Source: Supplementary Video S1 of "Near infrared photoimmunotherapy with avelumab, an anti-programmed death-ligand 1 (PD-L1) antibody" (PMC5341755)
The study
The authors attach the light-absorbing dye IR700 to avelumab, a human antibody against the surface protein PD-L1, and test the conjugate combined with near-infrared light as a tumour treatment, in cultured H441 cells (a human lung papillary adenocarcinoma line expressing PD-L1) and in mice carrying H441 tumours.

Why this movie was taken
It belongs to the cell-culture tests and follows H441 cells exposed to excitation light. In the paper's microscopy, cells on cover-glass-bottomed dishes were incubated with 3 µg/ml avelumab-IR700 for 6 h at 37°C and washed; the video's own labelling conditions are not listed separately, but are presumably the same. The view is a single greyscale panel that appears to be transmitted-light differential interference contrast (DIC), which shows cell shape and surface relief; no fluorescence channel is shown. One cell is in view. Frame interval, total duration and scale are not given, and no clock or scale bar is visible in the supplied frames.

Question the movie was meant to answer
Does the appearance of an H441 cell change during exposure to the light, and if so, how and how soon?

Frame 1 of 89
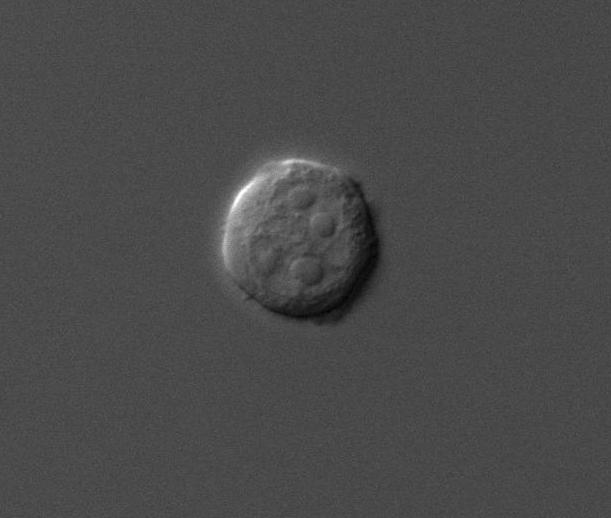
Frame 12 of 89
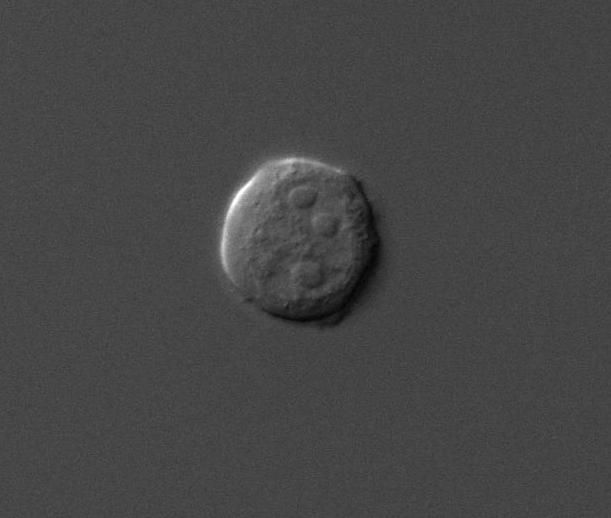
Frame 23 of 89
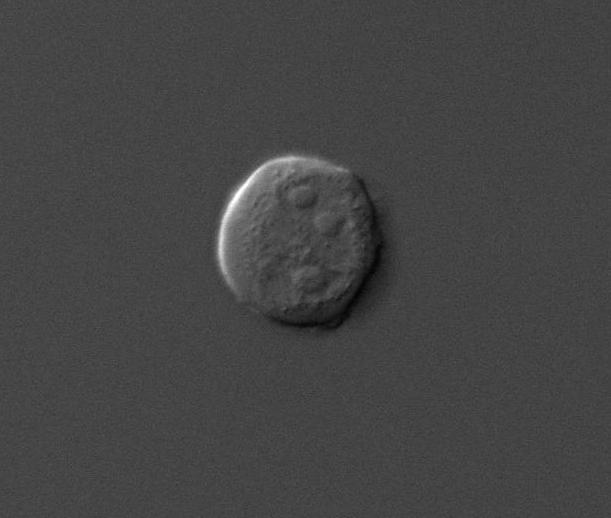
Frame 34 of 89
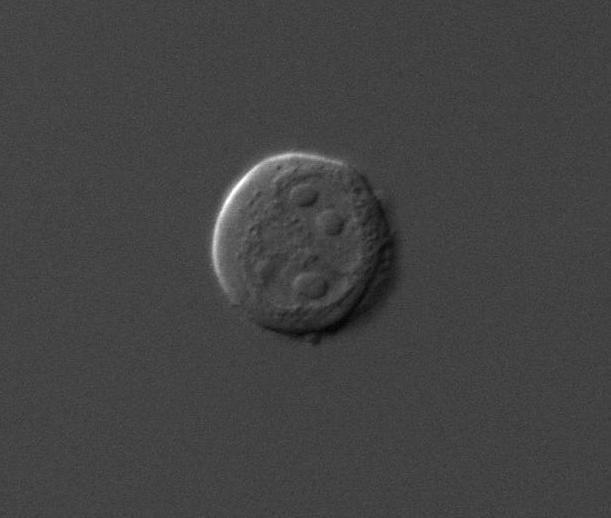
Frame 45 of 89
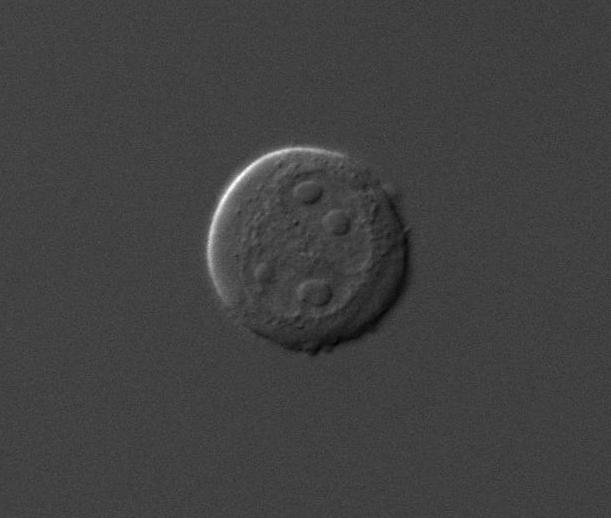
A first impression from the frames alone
The nucleus appears to expand before, and more than, the cell that encloses it. Seen: the nucleoli creep apart while the outline is still almost unchanged. By frame 76 the upper-to-lower nucleolar distance has nearly doubled, while the body is only about 1.6 times wider. Known: if the nucleus simply follows cytoplasmic osmolarity, it should scale with the cell or lag behind it. Inference: the extra expansion could mean ions change chromatin or lamina stiffness early, conjugate taken up during the 6 h incubation acts near the nucleus, or the nucleus flattens or rotates as the cell rounds up. An early nuclear response could be a pre-blebbing readout of photoimmunotherapy damage.

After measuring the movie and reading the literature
The nucleus swells with the dying cell
In this one light-treated cancer cell the nucleus widens nearly in step with the cell: its apparent head start follows a repeating imaging drift, and only a modest late excess, possibly flattening, remains once blebs appear.

What cannot be tested comes first. This is one cell in one movie, in 2D, with no nuclear label, clock or control. Volume, mechanism and repeatability are therefore untested.

The cell is dying by swelling. Its round body widens, blebs appear from about frame 51, and the interior coarsens. The first reader proposed that the nucleus expands before, and more than, the cell.

The nucleolar movement is real: 6 of 6 pairs among four nucleoli separate, by 1.63x to 2.14x, and hand-read positions agree. But the outline is not still. My first tracker suggested so only because it had locked on to the nuclear edge. The corrected one gives body against nucleolar spread of 1.095 vs 1.110 at frame 24 and 1.442 vs 1.515 at frame 54, with log-log slope 1.08 to 1.15. Interior texture scales with the body within about 0.02, and hand-placed nuclear ellipses within a few percent up to frame 53.

'Before' is not supported. Nucleoli nominally lead by 3-4 frames, which counts for the reader. But the early lead is a sawtooth locked to rim brightness (r = 0.87; 0 of 23 shifted controls match). At 6 of 6 brightness resets the ratio falls, at 5 of 6 nucleolar spread itself shrinks, and at 6 of 6 the body jumps up. Steady swelling should not do this; I infer focus drift and reset. Just after resets the lead is 0 to 3%.

'More than' holds modestly, and late. Over the bare body, fitted on bleb-free arcs, the excess is 5% at frame 54 and 12% at frame 66. Counting blebs as part of the cell leaves about 6%, so blebs explain about half. Uneven stretching suggests flattening or tilt for some of the rest, but a small true nuclear excess is not excluded.

Joint osmotic swelling is the simplest explanation. In other photoimmunotherapy-treated cells water enters and dextran prevents swelling. The nearest paper I opened reports cells and nuclei enlarging together within minutes in drug-induced oncosis. The source paper's four figures and supplement show cell swelling and blebs but no nuclear measurement.

What remains as new is small: a nucleus that keeps pace with a photoimmunotherapy-treated cell up to about 1.7x width, where saturation has been cited for hypo-osmotic shock. Z-stacks with nuclear and membrane labels would separate this from flattening. An early nuclear response as a readout of damage is not supported by this cell.

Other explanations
1. Flattening or tilt of nucleus and cell. For: uneven pair stretches (1.63-2.14), affine residual about 5 px, 7% anisotropy (1.931 vs 1.797). Against: in-plane rotation only 3 degrees; no height information. As a contributor to the late residue: 0.5; coexists.
2. Volume leaving into blebs shrinks the bare body relative to the nucleus. For: excess grows 5, 8, 11, 12% at frames 54, 58, 62 and 66 as blebs grow and is about 6% with blebs included. Against: about half remains. As a contributor: 0.7; coexists.
3. True nucleus-led early swelling (chromatin or lamina loosening, internalised conjugate). For: nominal lead of 3-4 frames; ratio never below 1 after resets. Against: the lead drops at 6 of 6 resets; texture shows no excess at frames 30-52; nothing in the movie reports chromatin, lamina or conjugate. 0.05.
4. True late nuclear excess after blebbing. For: 6% beyond the bleb-inclusive outline. Against: 2D only. 0.15.
5. Magnification or focus change alone. Against: the body grows 1.44x and blebs form. Under 0.02.

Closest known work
Nearest: PMC11322923 (opened, passages). Drug-induced oncosis enlarges both cells and nuclei within 5 min, with blebs, measured in 2D. Same joint swelling; different trigger, and populations at fixed times rather than one cell followed. Left as new: only that the nucleus of one photoimmunotherapy-treated cell can be followed widening with it.
PMC5354669 (opened, passages): treated 3T3-HER2 cells swell by water influx, dextran blocks it, and they bleb and burst. Same treatment class; no nuclear size in the passages read.
PMC5732807 (opened, passages): 3D volumes of treated cells, blebs and rupture; no nucleus in the passages returned.
PMC10850064 (opened, passages): hyperosmotic shock shrinks nucleus and cytoplasm without detectable lag and with little ratio change; it cites Finan and coworkers that nuclear swelling saturates under hypo-osmotic shock (that paper was not opened). Direction differs.
PMC9410708 (opened, passages): fission yeast nucleus as an ideal osmometer, ratio to the cell kept. Different organism.
PMC11174527 (opened, passages): holographic tomography of cell death; nothing on this question in the passages read.

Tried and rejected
- First mask: includes DIC halo and breaks up after frame 73; rough guide only.
- First outline tracker: locked on to the nuclear edge from about frame 24 and gave a false slope of about 2; replaced by the outermost-edge tracker, agreeing with hand reads and the frame-54 arc fit (1.440 vs 1.442).
- Body circle of a check after about frame 60 is pulled out by blebs; replaced late by arc fits.
- My earlier statement that most of the late excess comes from leaving out blebs was too strong: about half does.
- A check returned nothing and was rerun in reduced form; the per-nucleolus size test was not completed and no claim rests on it.
- No near-duplicate neighbouring frames were found.

